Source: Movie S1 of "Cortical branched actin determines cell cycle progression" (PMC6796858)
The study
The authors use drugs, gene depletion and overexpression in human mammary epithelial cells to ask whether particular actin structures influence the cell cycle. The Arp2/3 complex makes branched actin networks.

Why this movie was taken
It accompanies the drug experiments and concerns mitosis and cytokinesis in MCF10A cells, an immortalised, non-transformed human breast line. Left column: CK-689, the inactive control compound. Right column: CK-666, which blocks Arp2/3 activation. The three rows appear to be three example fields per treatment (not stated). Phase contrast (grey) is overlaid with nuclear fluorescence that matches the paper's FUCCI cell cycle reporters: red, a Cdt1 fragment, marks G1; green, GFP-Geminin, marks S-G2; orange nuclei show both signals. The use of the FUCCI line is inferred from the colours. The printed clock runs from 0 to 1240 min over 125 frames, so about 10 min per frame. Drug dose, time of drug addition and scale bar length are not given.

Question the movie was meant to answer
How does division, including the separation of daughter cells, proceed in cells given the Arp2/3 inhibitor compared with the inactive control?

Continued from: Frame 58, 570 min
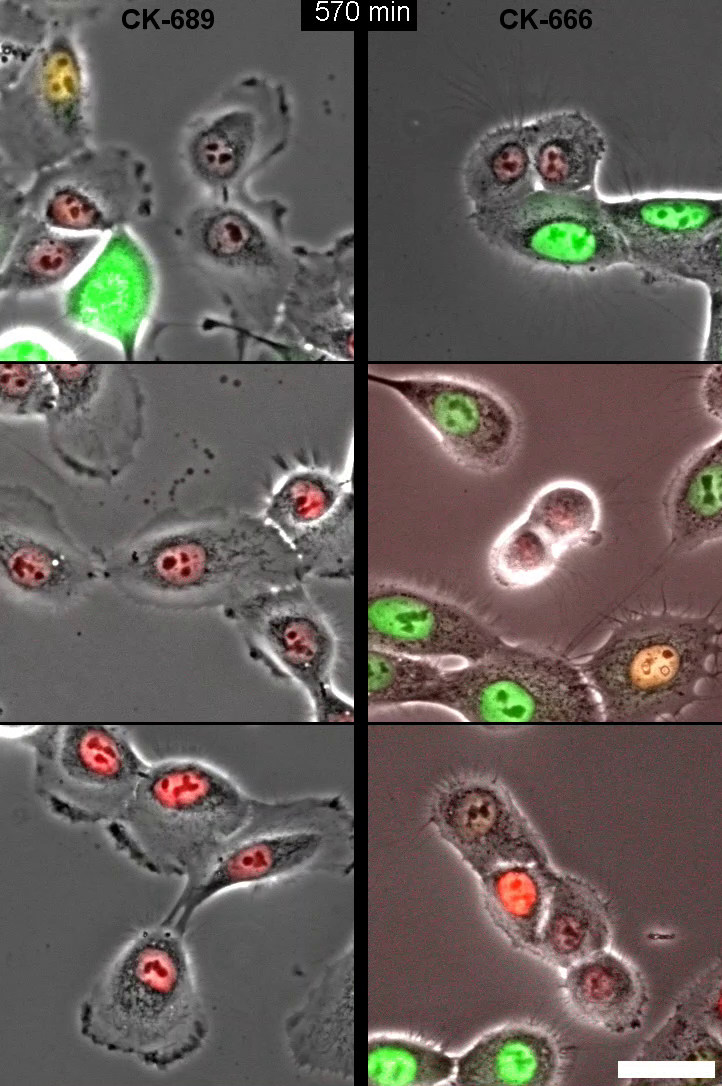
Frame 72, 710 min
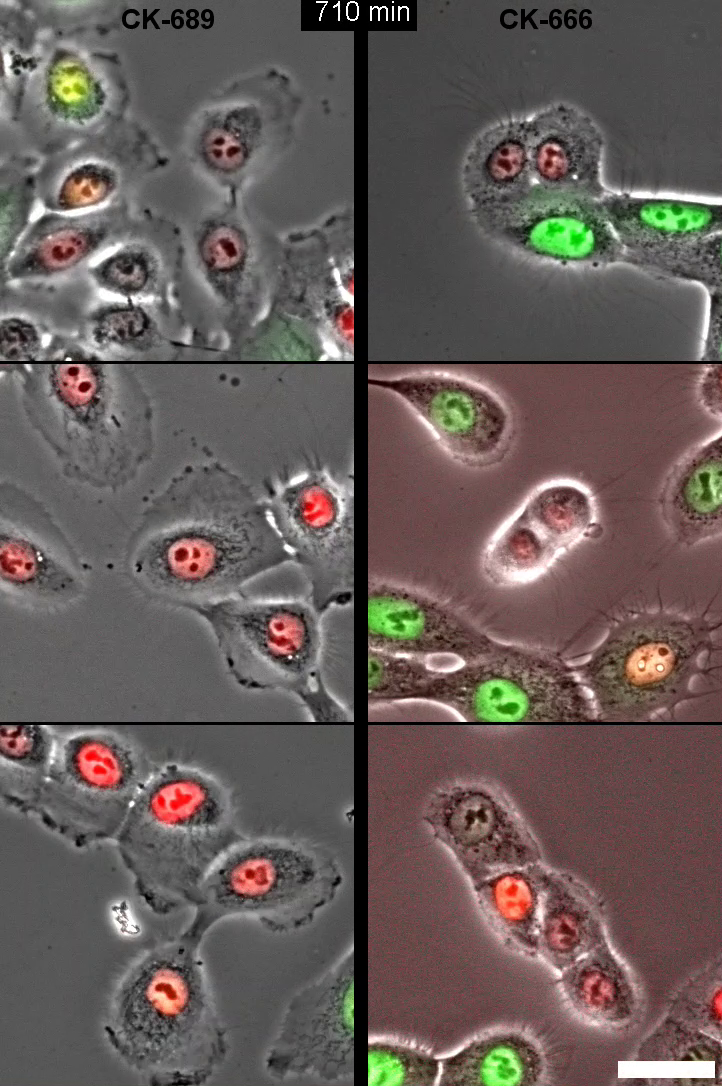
Control cells now complete one separation and start new rounds of division. The middle pair's neck thins to a single filament by 600 min and breaks by 610, leaving a clear gap with small dark remnants, perhaps of the bridge. The leading daughter's trailing tip rounds off and it spreads a new lamella sideways, so traction from branched-actin protrusion probably helped stretch the link until it parted. The top pair keeps its dark bridge and the bottom pair its waist, so hours of pulling do not guarantee a break.

The large mitotic control cell rounds by 590 min, furrows by 620 and has lost GFP-Geminin by 640; its daughters flatten by 710. Its neighbour has already divided by about 590 min. The double-positive control cell shifts further toward Geminin, and a G1 neighbour turns orange, consistent with G1/S passage. The lower bottom daughter also begins to gain Geminin from about 640 min, while still tethered to its sister, so visible separation is not a precondition for nearing S phase.

The CK-666 top pair flattens until its cleft is hard to follow, although a bright gap persists where the daughters meet their neighbour. The middle pair's outer notch shallows, yet a bright cleft still divides its nuclei, so tighter apposition is likelier than furrow regression. The bottom pair keeps a visible boundary. The treated double-positive cell dims slightly in both reporters, and no new mitosis appears among treated S-G2 cells.

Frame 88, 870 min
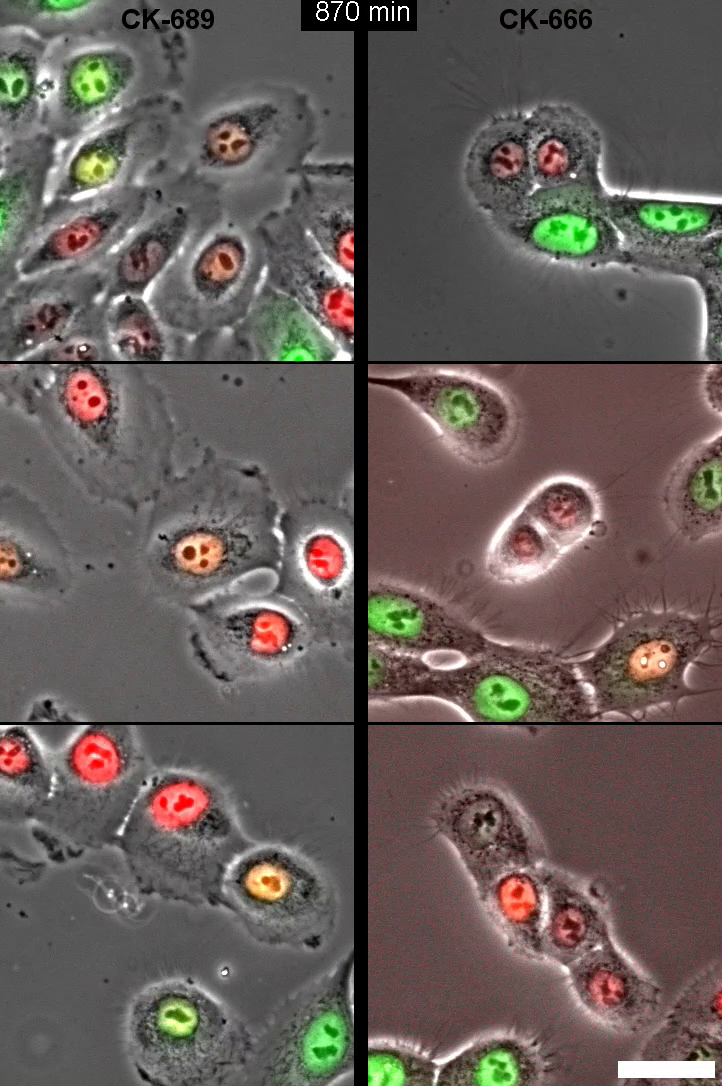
Control daughters finish parting while moving toward S phase. The top pair's dark bridge comes away from the upper daughter between 710 and 730 min and shrinks to a dark remnant beside the lower one. The bottom pair's stretched waist snaps between 740 and 750 min, leaving only a hair-thin strand, so all three control pairs are now apart. The released lower daughter rounds its tail into a compact disc. Earlier outward spreading, probably Arp2/3-driven, may have strained these links, but abscission machinery could have made the final cut.

GFP-Geminin joins the Cdt1 reporter in all three pairs, as expected around G1/S. The bottom daughters are most advanced: the lower one was already double-positive before the waist broke, so the two events are not in a fixed order. In the middle and top pairs Geminin becomes clear only after parting. The older double-positive control becomes largely Geminin-positive, consistent with S phase. A neighbour of the middle pair rounds but keeps strong Cdt1 reporter, arguing against mitosis.

CK-666 pairs remain joined and Cdt1-positive with no measurable Geminin gain, consistent with G1 delay, although they divided slightly later. Visible boundaries in the top and middle pairs argue against furrow regression. The treated double-positive cell changes little, and treated S-G2 cells still do not round.

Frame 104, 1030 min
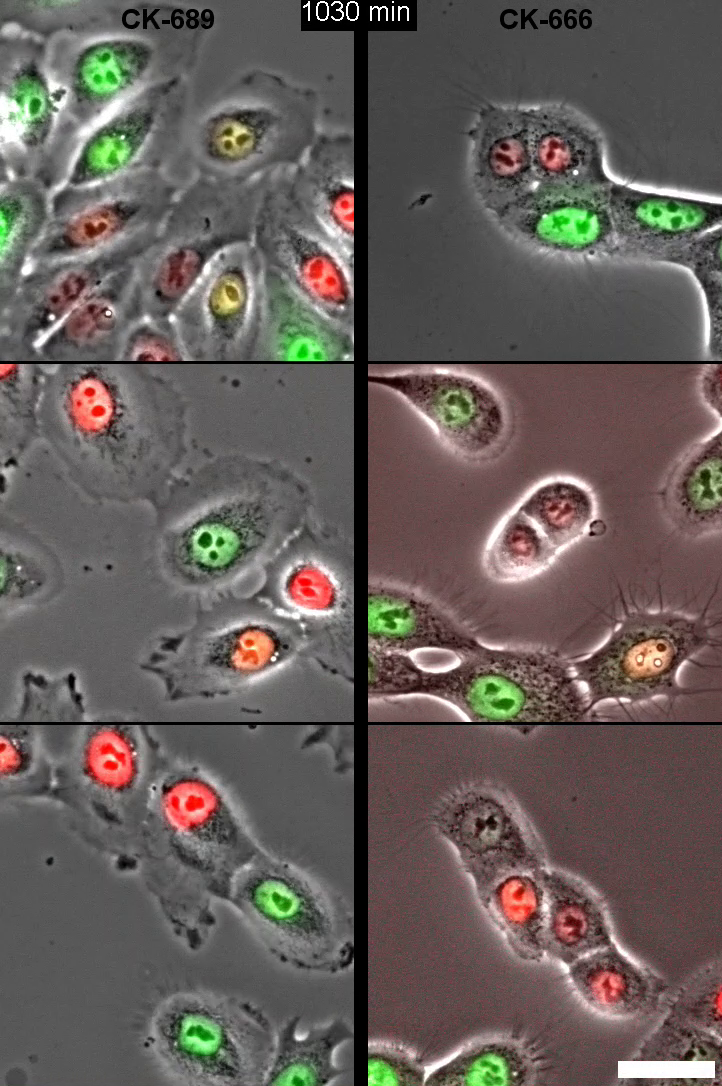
Control daughters now leave G1 behind. In the middle and bottom pairs the Cdt1 reporter fades while GFP-Geminin persists: the lower bottom daughter is almost purely Geminin-positive by 900 min, the middle pair by about 1000, and the upper bottom daughter by 1030. This graded switch, over roughly one to two hours, fits S-phase destruction of the Cdt1 fragment once APC/C-Cdh1 has shut off and spared Geminin. The top pair is slower, still double-positive with more Geminin. Entry is not universal, since several control neighbours remain strongly Cdt1-positive.

CK-666 daughters hold the Cdt1 state and gain no clear Geminin, still joined and little changed in shape. They are now about 12 h past division, whereas all control daughters were double-positive by about 10 h, so their slightly later birth no longer explains the difference. Open space surrounds much of the treated cells, making simple crowding an unlikely cause. A G1 delay linked to lost branched actin is therefore better supported, though its signalling remains unseen. The treated double-positive cell is unchanged.

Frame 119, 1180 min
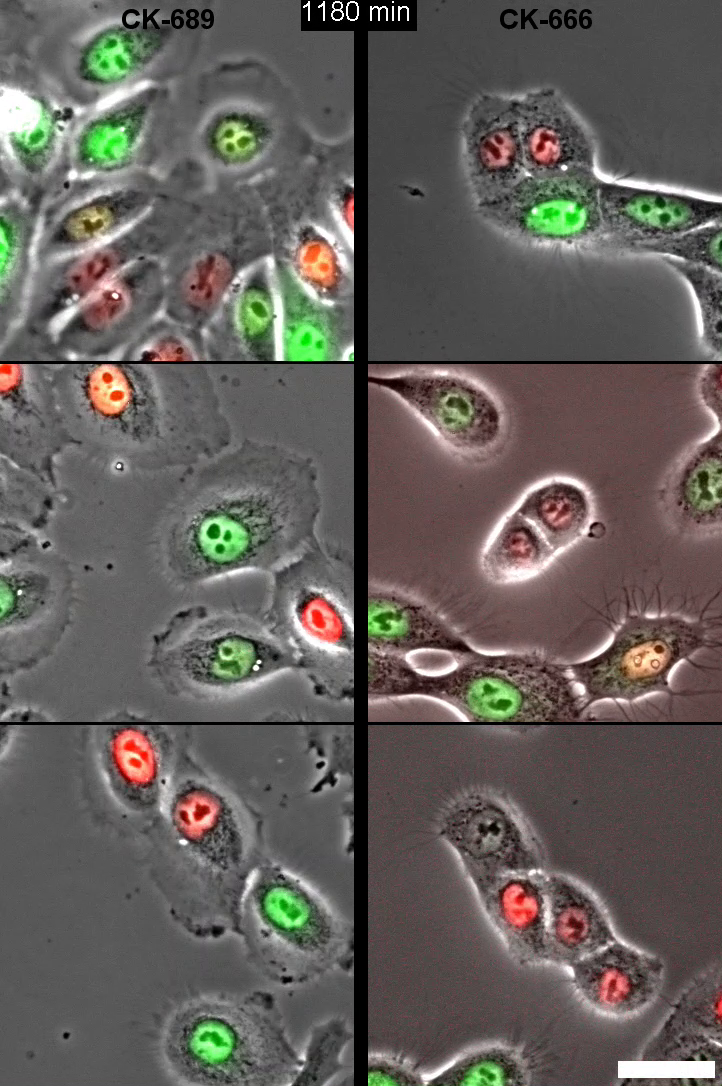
More control cells pass from G1 into S phase, while the CK-666 daughters do not. The slower top daughters lose Cdt1 reporter relative to GFP-Geminin: the lower is largely Geminin-positive by 1160 min, and its sister trails. A double-positive cell in the middle field makes the whole switch between about 1060 and 1180 min, so S-phase loss of the Cdt1 fragment takes roughly two hours there, though longer in the top daughters. Two older G1 neighbours also turn double-positive. The tall Cdt1-positive cell flattens and stays in G1, confirming that its rounding was not mitotic.

CK-666 daughters keep their Cdt1 state and sharp shared boundaries more than 14 h after division, strengthening the case for G1 delay and arguing further against furrow regression. The treated double-positive cell is steady.

Treated S-G2 cells still do not round, and one of them changes state instead. The elongated cell beside the top pair loses about a third of its Geminin between 1030 and 1180 min, without rounding, dividing or gaining Cdt1 reporter, while the cell touching it stays bright, so illumination or bleaching alone is an unlikely cause. It may be leaving G2 without mitosis, as damaged cells can when APC/C-Cdh1 is switched on early (PMC5418196), or simply making less reporter. Inhibition may therefore also affect later phases, or broader drug effects may contribute.

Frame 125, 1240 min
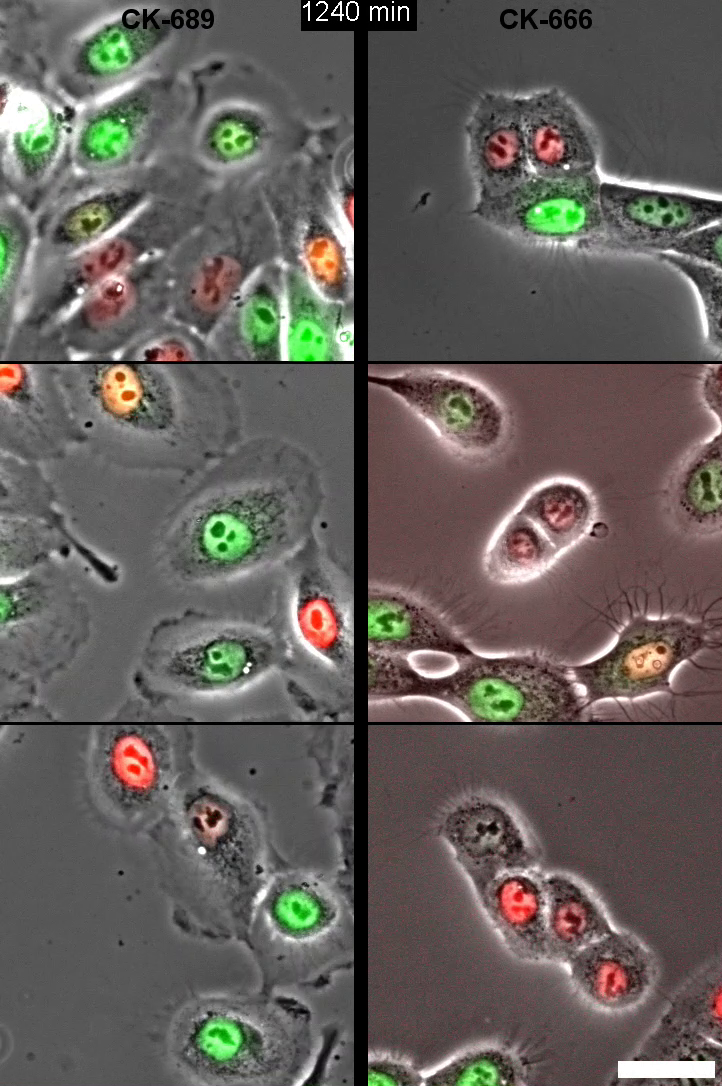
Control cells keep leaving G1 to the end. The trailing top daughter loses more of its Cdt1 signal, down to less than half its peak, and is mainly Geminin-positive at 1240 min, so every control daughter has switched or nearly so. In the middle field the older G1 cell that had turned double-positive gains more GFP-Geminin, consistent with approaching S phase. A bottom-field cell behaves differently: its Cdt1 reporter falls by more than half within the hour while its neighbour's stays strong, yet little Geminin appears. It may be starting S phase with low Geminin expression, but altered reporter expression is also possible.

CK-666 daughters remain Cdt1-positive and in contact about 15 h after cleavage. The treated double-positive cell holds its low, mixed signal. The elongated S-G2 cell beside the top treated pair keeps losing Geminin, to about a third of its level some four hours earlier, still without mitosis; leaving G2 undivided or reduced reporter synthesis could each explain this.

Arp2/3 inhibition therefore spares rounding and furrowing here, but is associated with poor daughter dispersal and G1 persistence. Branched actin may promote both cell separation and a signal for S-phase entry, though these fields cannot link the two causally. Whether treated daughters completed abscission remains unresolved.

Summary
MCF10A cells combine a contractile cortex, which rounds and cleaves them, with branched-actin protrusions, which probably spread and move the daughters. Control cells ruffle and migrate throughout; CK-666 cells lack broad lamellae and barely move, consistent with Arp2/3 inhibition. By about 210 min one cell per field enters mitosis, as GFP-Geminin spreads beyond the nucleus. The controls cleave at about 250–280 min and the treated cells at about 290–320 min; in both, Geminin disappears around cleavage, as expected when APC/C is active. Control daughters extend lamellae from opposite ends and stretch their last links, parting at about 610 min (middle), 720–730 min (top) and 750 min (bottom). They accumulate Cdt1 reporter, become double-positive by 870 min, the lower bottom daughter before it parts from its sister, and are mainly Geminin-positive by 1240 min, consistent with S-phase entry. Treated daughters flatten to varying degrees almost in place. They remain in contact and Cdt1-positive, without Geminin, to 1240 min, about 15 h after cleavage. This fits independent evidence that CK-666 blocks MCF10A cells in G1 (PMC9189929).

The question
The movie answers partly. Arp2/3-inhibited cells round, lose Geminin and furrow in all three fields (210–360 min), so these steps proceed without normal branched-actin activity, assuming effective inhibition. Daughter dispersal differs clearly: control pairs are pulling apart or spreading by 360 min and are separate by 870 min, whereas all three treated pairs still touch at 1240 min. Contact does not prove failed abscission, because phase contrast cannot resolve a cut bridge between pressed-together cells. Alignment of the fields on mitotic entry prevents comparing when cells enter mitosis, but not how long it lasts: from envelope breakdown to furrow takes about 50–80 min in the three matched controls and about 70–120 min in the treated cells. That suggests a modest mitotic delay, but with overlapping ranges and 10 min sampling it is not established. Three divisions per treatment, possibly selected, show a consistent pattern but no frequency.

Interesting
1. Treated neighbours also fail to advance. One cell carries both reporters for 1240 min, but its Geminin falls by about 60% before levelling off near 800 min. No visible S-G2 cell rounds; several slowly lose Geminin, and one beside the top pair loses about two thirds of it in the last four hours without mitosis or Cdt1 gain, while several control neighbours divide. Some may leave G2 undivided, reporter synthesis may fall, or the drug may be broadly harmful; bleaching may contribute, although it would not explain the differences between neighbours. The fading is clear; its cause is uncertain. Cyclin B1 and p21 staining, EdU pulses, drug washout and Arp2/3 subunit depletion would test this.

2. Treated daughters carry prominent rounded protrusions at 290–320 min in all three fields; the bottom pair loses them by 330 min. They are probably blebs, suggesting that branched actin helps hold the membrane to the cortex during cleavage, although one control blebs slightly too. Partial Arp2/3 loss also triggers blebbing in T cells (PMC7028084). I am moderately confident; imaging membrane, F-actin and myosin, and counting blebs across many cells, would test this.

3. The uppermost G1 cell in the bottom treated field loses most of its Cdt1 reporter by about 570 min and nearly all by 640, yet gains no Geminin by 1240 min. The control cells that could be followed through G1/S gain Geminin before Cdt1 falls, so lost reporter expression is likelier than ordinary S-phase entry, with low Geminin expression still possible; a late control cell behaves similarly. The fading is clear, its meaning is not. EdU with endogenous Cdt1 and Geminin staining would distinguish these.

